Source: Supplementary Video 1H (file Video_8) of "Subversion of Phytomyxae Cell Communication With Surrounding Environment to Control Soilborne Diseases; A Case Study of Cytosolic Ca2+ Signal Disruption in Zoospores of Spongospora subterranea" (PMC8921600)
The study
The authors expose swimming zoospores of Spongospora subterranea, the cause of potato powdery scab, to compounds that interfere with calcium signalling, and examine swimming, chemotaxis, root attachment and root infection.

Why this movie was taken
It is one of three replicate recordings (G to I) of zoospores 10 min after suspension in 50 µM LaCl3, a calcium channel blocker. Companion videos show deionized water (A to C) and 5 µM trifluoperazine (D to F). One zoospore was brought into focus in a chamber about 0.18 mm deep. Single panel, phase contrast light microscopy at 400×, no fluorescent marker. Zoospores average about 4.8 µm across and carry one short and one long flagellum. Recorded at 59.94 fps; videos were standardized to 30 s for analysis, but this file's timing is not stated. No clock or scale bar.

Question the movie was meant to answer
How, if at all, do zoospores move in this treatment, and along what path?

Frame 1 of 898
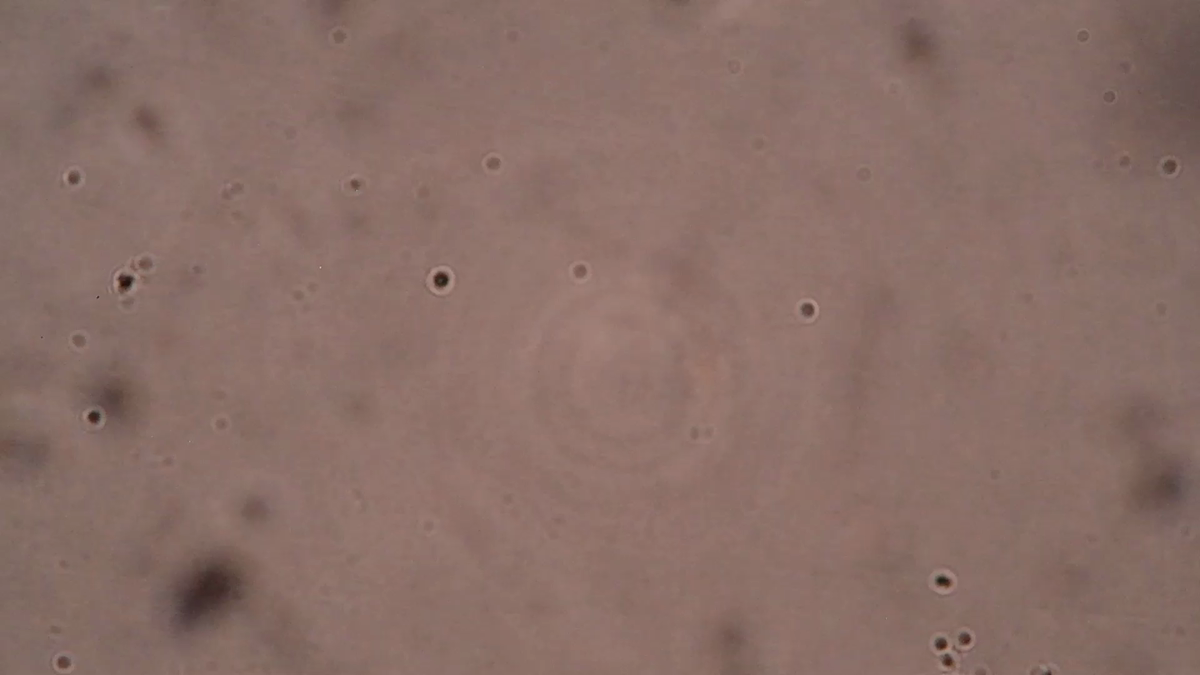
The system is a suspension of *Spongospora subterranea* zoospores, wall-less cells about 5 µm across that must reach a potato root on limited stored energy. Each carries a short and a long flagellum. In flagellates generally, dynein motors slide the axoneme's microtubules to bend the flagellum, and calcium entering through membrane channels can alter the waveform and so trigger turns. How far this holds in *Spongospora* is less certain. Lanthanum blocks many calcium channels from outside the cell, so this probable LaCl3 treatment asks whether reduced calcium entry stops the beat, slows it, or leaves the cell swimming but steering differently.

After about 10 min of exposure, the likely focal zoospore is still a compact, intact sphere, its dense body ringed by a phase halo, with no sign of bursting or gross swelling. It lies alone, away from the small cluster of bodies nearby. Its flagella are not resolved, so beating cannot be judged, and a single frame cannot separate swimming from drifting or rest. A round outline also fits an encysting cell, so shape alone does not prove motility. Other small round bodies could be zoospores, cysts or debris; their displacement relative to one another will help distinguish active swimming from shared flow.

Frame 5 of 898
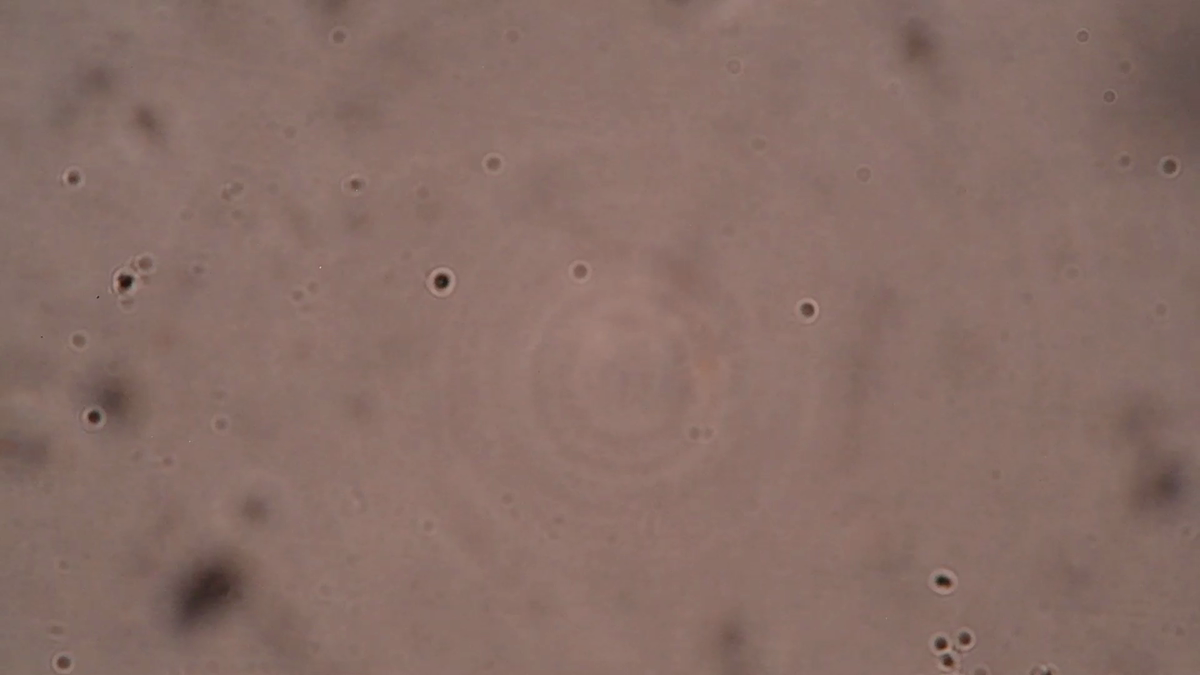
The likely focal zoospore barely changes position over this interval, so it is not in a fast run at this moment. It shifts by a small fraction of its own diameter while neighbouring bodies hold their places. That hints at movement of its own rather than shared flow, but so small a step could equally be Brownian jiggle or a slight wobble from a weak flagellar beat.

The interval lasts about 0.07 s at the recorded rate, or perhaps twice that if the file plays every second frame. A zoospore cruising at several tens of µm/s would probably have moved by a good part of a body length or more. So brief a view cannot tell a pause or slow phase from lasting inhibition by lanthanum. The cell stays round and intact, and the slight change inside its dense body fits a small tilt or focus shift. None of the other round bodies visibly swims.

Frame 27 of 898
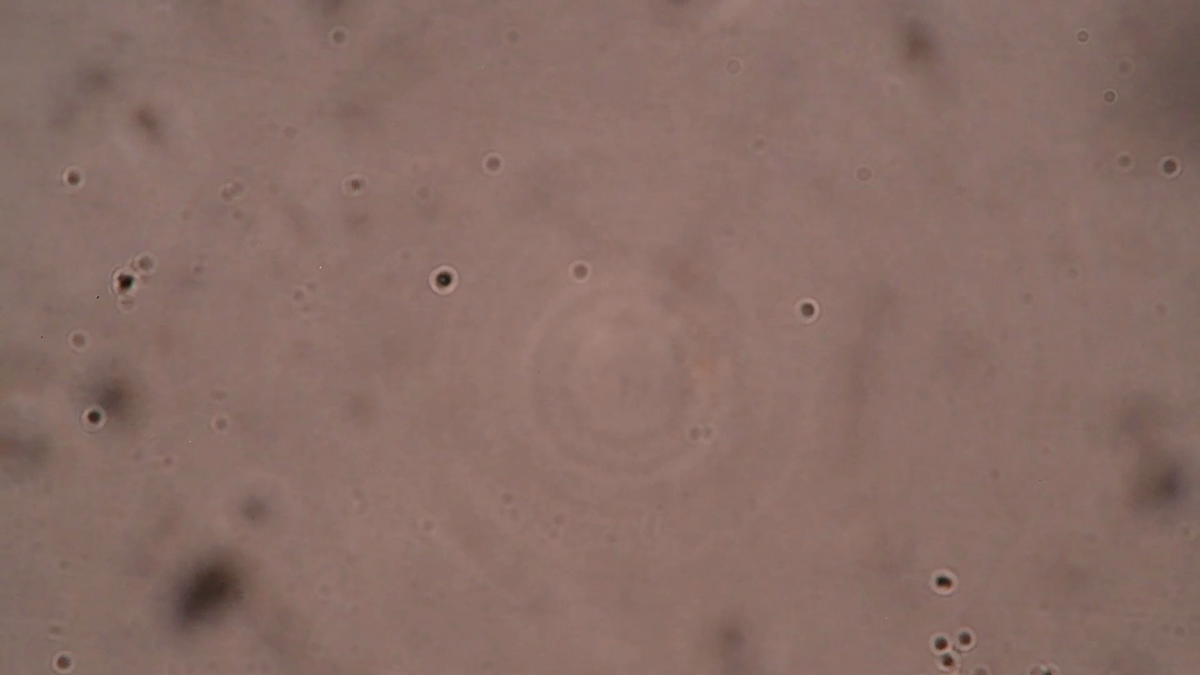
The focal zoospore is probably driving itself but getting almost nowhere. It slides sideways by roughly half the width of its dense body, slows at the far point, then comes most of the way back, while neighbouring bodies, including the nearby cluster, hold still. At about 2 µm in a few tenths of a second or less, whichever playback rate applies, this smooth excursion is well beyond the Brownian motion expected of a 5 µm cell. The jiggle I allowed for earlier is therefore an unlikely main cause, and shared flow or stage shift does not fit.

The likeliest source is flagellar beating, so lanthanum has probably not silenced the motor in this cell. The path could be a rocking motion, a tight turn seen nearly edge-on, or a cell held loosely by a flagellum. Without visible flagella or the water controls, I cannot say whether reduced calcium entry causes this confinement. The other round bodies stay put, perhaps settled, encysted or inactive.

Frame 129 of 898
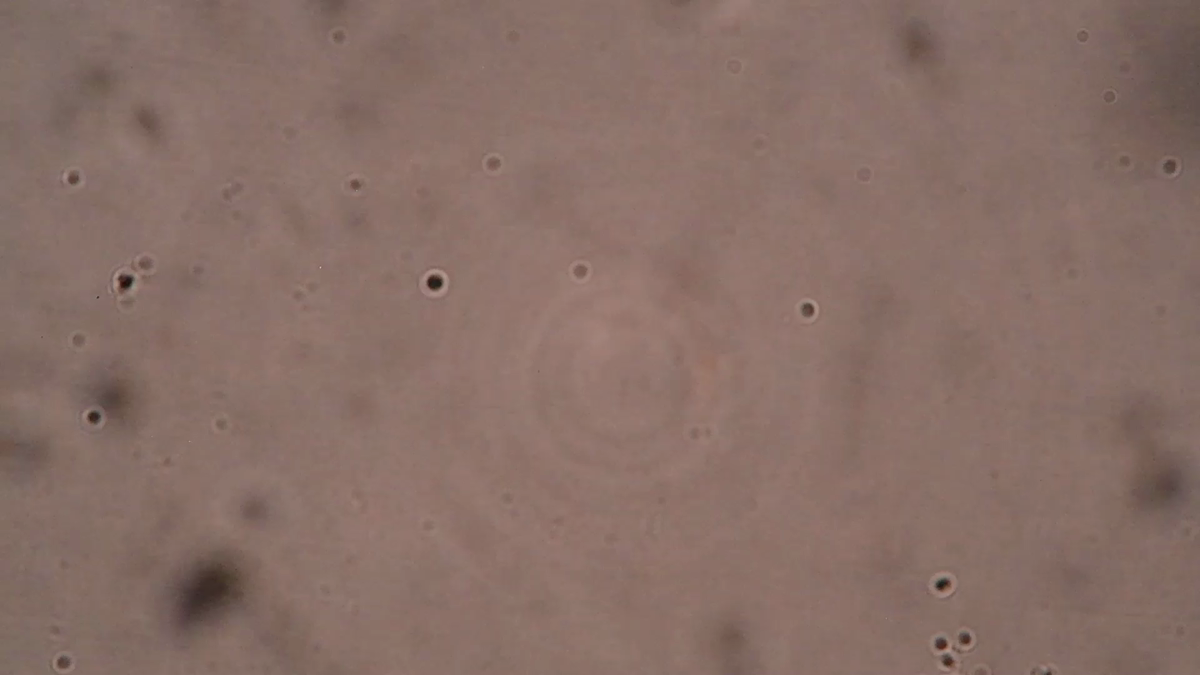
The focal zoospore finishes coming back from its opening excursion and overshoots, then goes quiet. Over about 1.7 to 3.4 s, depending on the true frame rate, it slides roughly half a cell diameter, about 2.5 µm, toward the nearby cluster, while most neighbouring bodies stay fixed. It is fastest at the start and slows smoothly, with most of the path covered in the first third, and it settles some 1.5 to 2 µm beyond where the movie found it.

This decelerating slide is larger than Brownian motion would usually produce. It looks like the tail of the return already under way, as if the cell relaxed after a stroke on a loose attachment, although a fading flagellar beat could give the same curve. The later steps are small enough for diffusion alone. The dense body has lost its bright centre, probably because the cell rotated or changed depth.

Overshooting means that the first recorded position was not the resting point, so a loose tether remains possible. A net speed near 1 to 2 µm/s or less is far below sustained zoospore swimming. This fits suppressed propulsion under lanthanum, but early encystment or a spent cell could look the same.

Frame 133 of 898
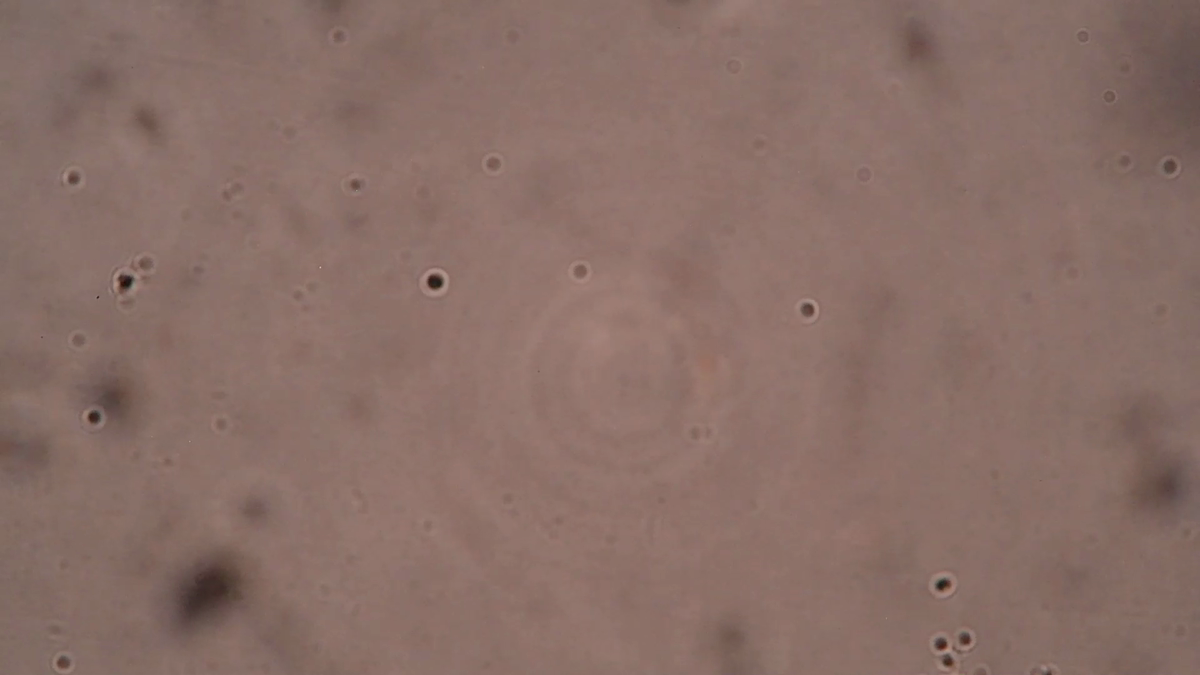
The focal zoospore makes no measurable progress over this interval of about 0.07 to 0.13 s, depending on playback rate. Any shift is roughly 0.2 µm or less, similar to the Brownian movement expected of a 5 µm cell and close to the frame-to-frame flicker. A cell cruising at several tens of µm/s would have moved several µm, so this zoospore is not in a run now, and nothing here repeats its earlier sideways excursion.

The cell therefore seems to be in a quiet phase, with a flagellar beat that is stopped, very weak or producing no net thrust. That agrees with suppressed propulsion under lanthanum, but a brief pause, a tether or the start of encystment would look the same. Its outline stays round and intact, with no lysis or visible cyst-wall change, and the neighbouring bodies also stay put.

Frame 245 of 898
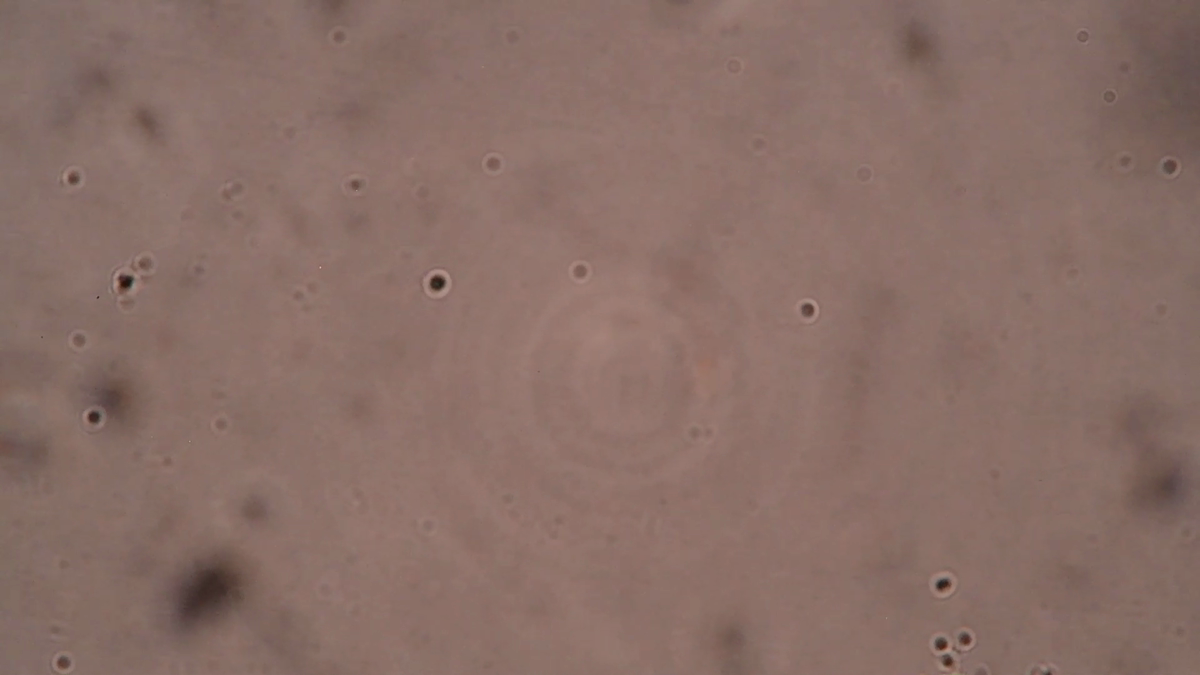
The focal zoospore can still move itself, but in brief bursts that bring almost no progress. It stays quiet for most of the first half of this interval, about 1 to 2 s depending on playback rate. It then jumps roughly half a cell diameter, about 2 to 3 µm, within 0.3 to 0.6 s, and returns more slowly to within about 0.5 µm of its start. The jump is several times the expected Brownian step and neighbouring bodies hold still, so a bout of flagellar beating is the likeliest cause. The earlier quiet phase was therefore a pause, not a permanent stop.

The quick displacement and slower return revive the idea of a loose tether, perhaps a flagellum stuck to the glass and relaxing after a beat, though a reversed or turning beat could do the same. Intermittent, unproductive beating fits disturbed calcium control under lanthanum, but adhesion or early encystment could also explain it. The dense body's mottled look probably reflects a slight tilt or depth change.

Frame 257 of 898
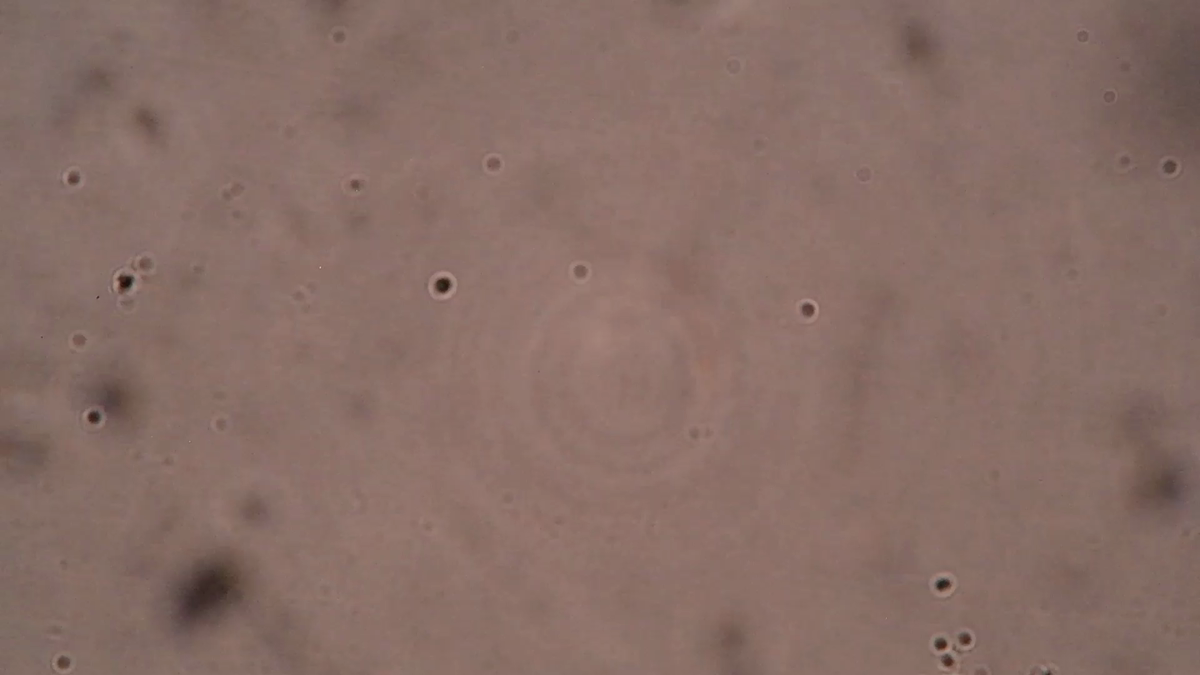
The focal zoospore has started another self-driven bout, soon after its last one. It holds nearly still for the first half of this interval, then slides about 2 µm, under half its diameter, away from the nearest cluster over roughly 0.1 to 0.2 s, depending on playback rate. Neighbouring bodies stay fixed, and the step is several times what Brownian motion should give a 5 µm cell in that time, so a flagellar stroke or short beat train is the likeliest cause.

The motion briefly reaches around 10 to 20 µm/s. This supports a motor that can still generate thrust but does so intermittently, rather than an axoneme that is fully silenced. The cell is still displaced at the end, so whether it will recoil, as a loose tether would predict, is not yet shown. Lanthanum may be disturbing how beating is sustained, though adhesion or early encystment remains possible. The cell stays round and intact.

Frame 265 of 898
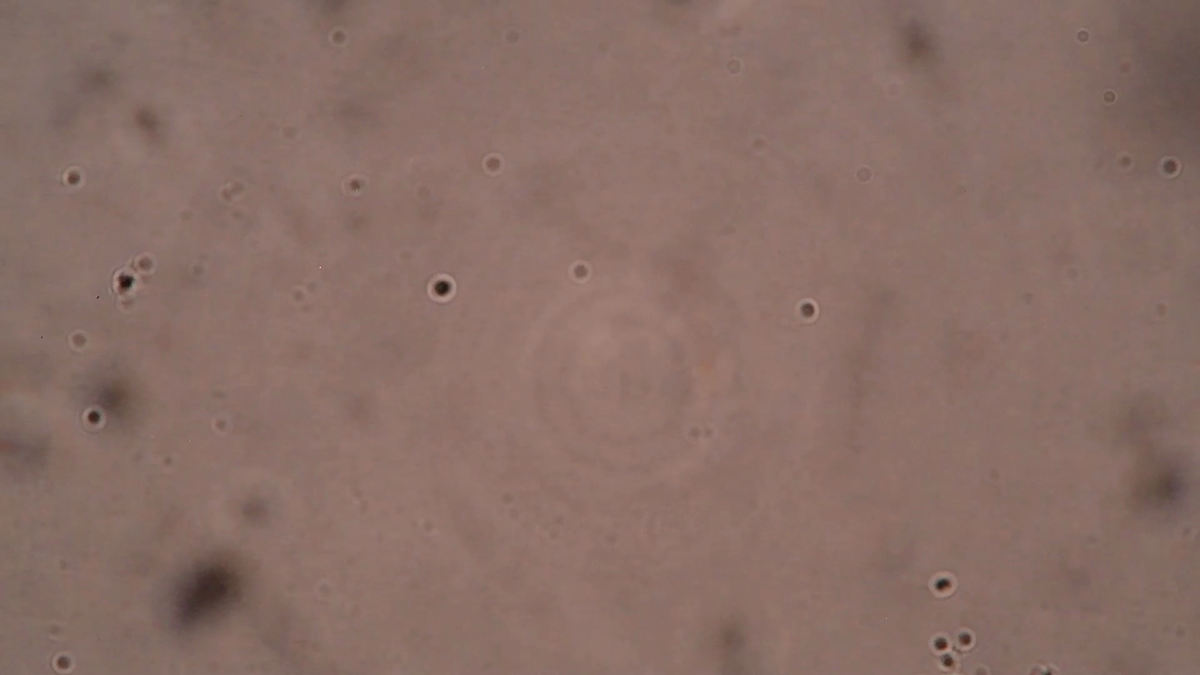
The focal zoospore slows but keeps moving after its last bout, and it does not simply recoil. Over about 0.13 to 0.27 s, depending on playback rate, it drifts roughly 0.5 to 1 µm, mostly across the direction of the earlier slide and only slightly back toward the nearest cluster, while neighbouring bodies hold still. Its speed, a few µm/s, is well below the burst just before. The step is perhaps two to four times the expected Brownian displacement, so weak residual beating is likely, though diffusion may contribute.

The sideways path weakens a straight, spring-like return along a tether. It fits better with a tight curve, or with the cell swinging around a flagellum held to the glass. In many flagellates, calcium sets waveform and turning, so lanthanum could plausibly leave thrust intact but poorly directed; without resolved flagella, this is a guess. The cell remains round and intact.

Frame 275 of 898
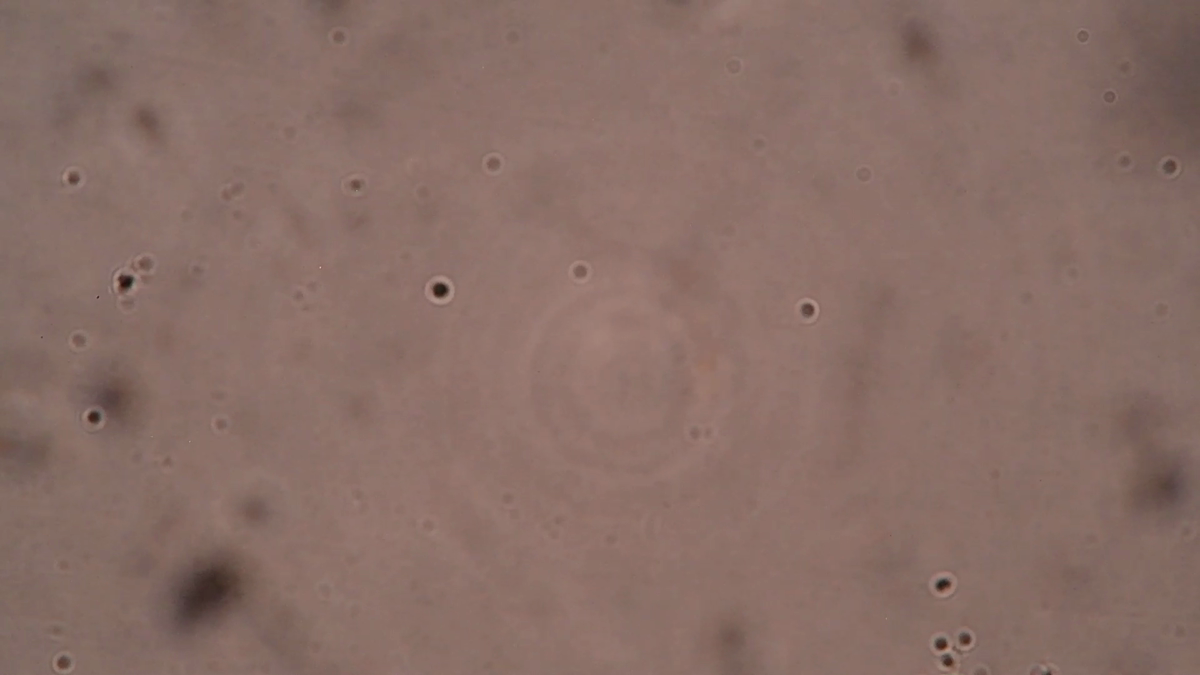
The focal zoospore keeps creeping at a steady, slow pace after the bout and has not yet stopped. It covers about 0.8 µm over roughly 0.17 to 0.33 s, depending on playback rate, with the movement spread through the whole interval. The average is only about 2 to 5 µm/s, perhaps three times the expected Brownian step, so a weak flagellar beat or relaxation of an attachment is probable, though diffusion could account for some of it. Neighbouring bodies do not move.

The cell now heads partly toward the nearest cluster as well as sideways, so its path curves. It is not retracing its route: its distance from where the bout began is still growing slightly. This argues against a straight elastic recoil so far, and fits a tight arc or swinging around an anchored flagellum. Water has no useful inertia at this scale, so the cell cannot simply coast. Propulsion under lanthanum still looks weak and poorly directed, but the movie alone cannot assign that to blocked calcium entry.

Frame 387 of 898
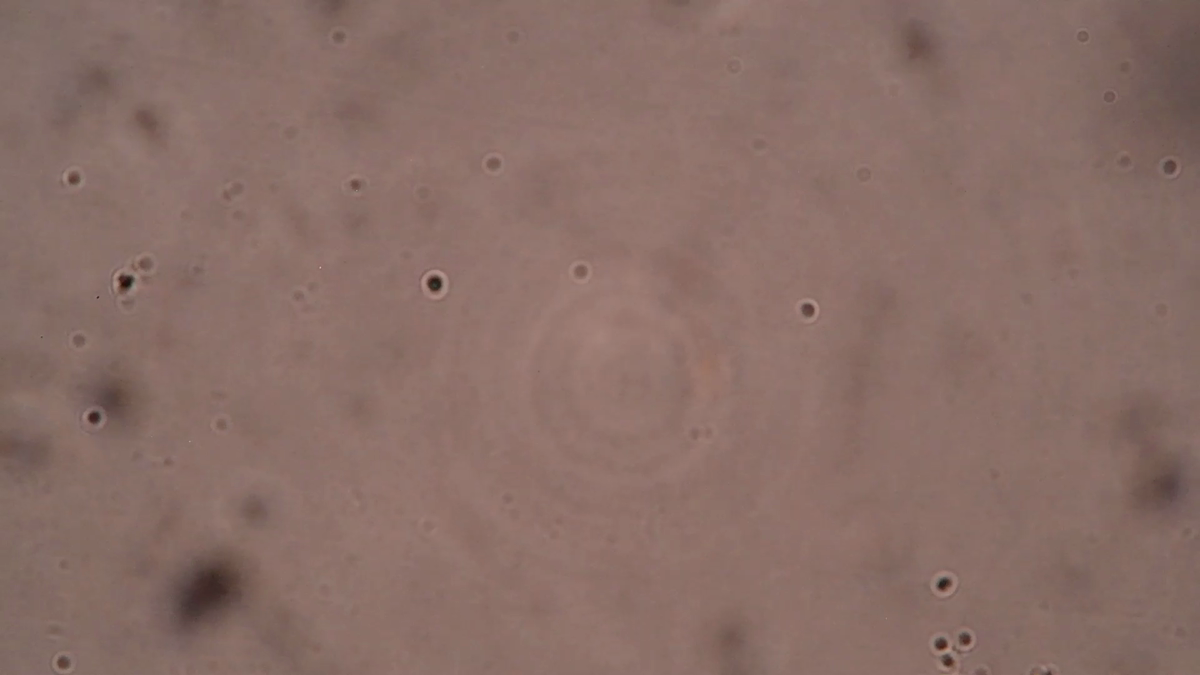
The focal zoospore is active for most of this interval, curving back from its last bout and then kicking again, with little ground gained. In the first 0.3 to 0.7 s, depending on playback rate, it turns and slides about 1.3 µm away from the nearest cluster. It holds briefly, then drifts about 1.5 µm toward the cluster over 0.7 to 1.4 s. The curved course of out, round and back fits a cell swinging about an anchor or turning very tightly, and is more ordered than diffusion would usually be.

A new kick follows. The cell moves about 2.5 µm, mostly across the line to the nearest cluster, within 0.4 to 0.7 s, and gives back over half of that by the end. Neighbouring bodies stay fixed and the shift is several times the expected Brownian step, so intermittent flagellar beating is likely.

The partial return again suits a loose attachment or a turning beat, without separating them. The bright centre reappearing in the dense body around this bout suggests that the cell tilted or changed depth. The motor still works, but sustained swimming has not resumed; disturbed calcium control under lanthanum is plausible, as are adhesion or early encystment.

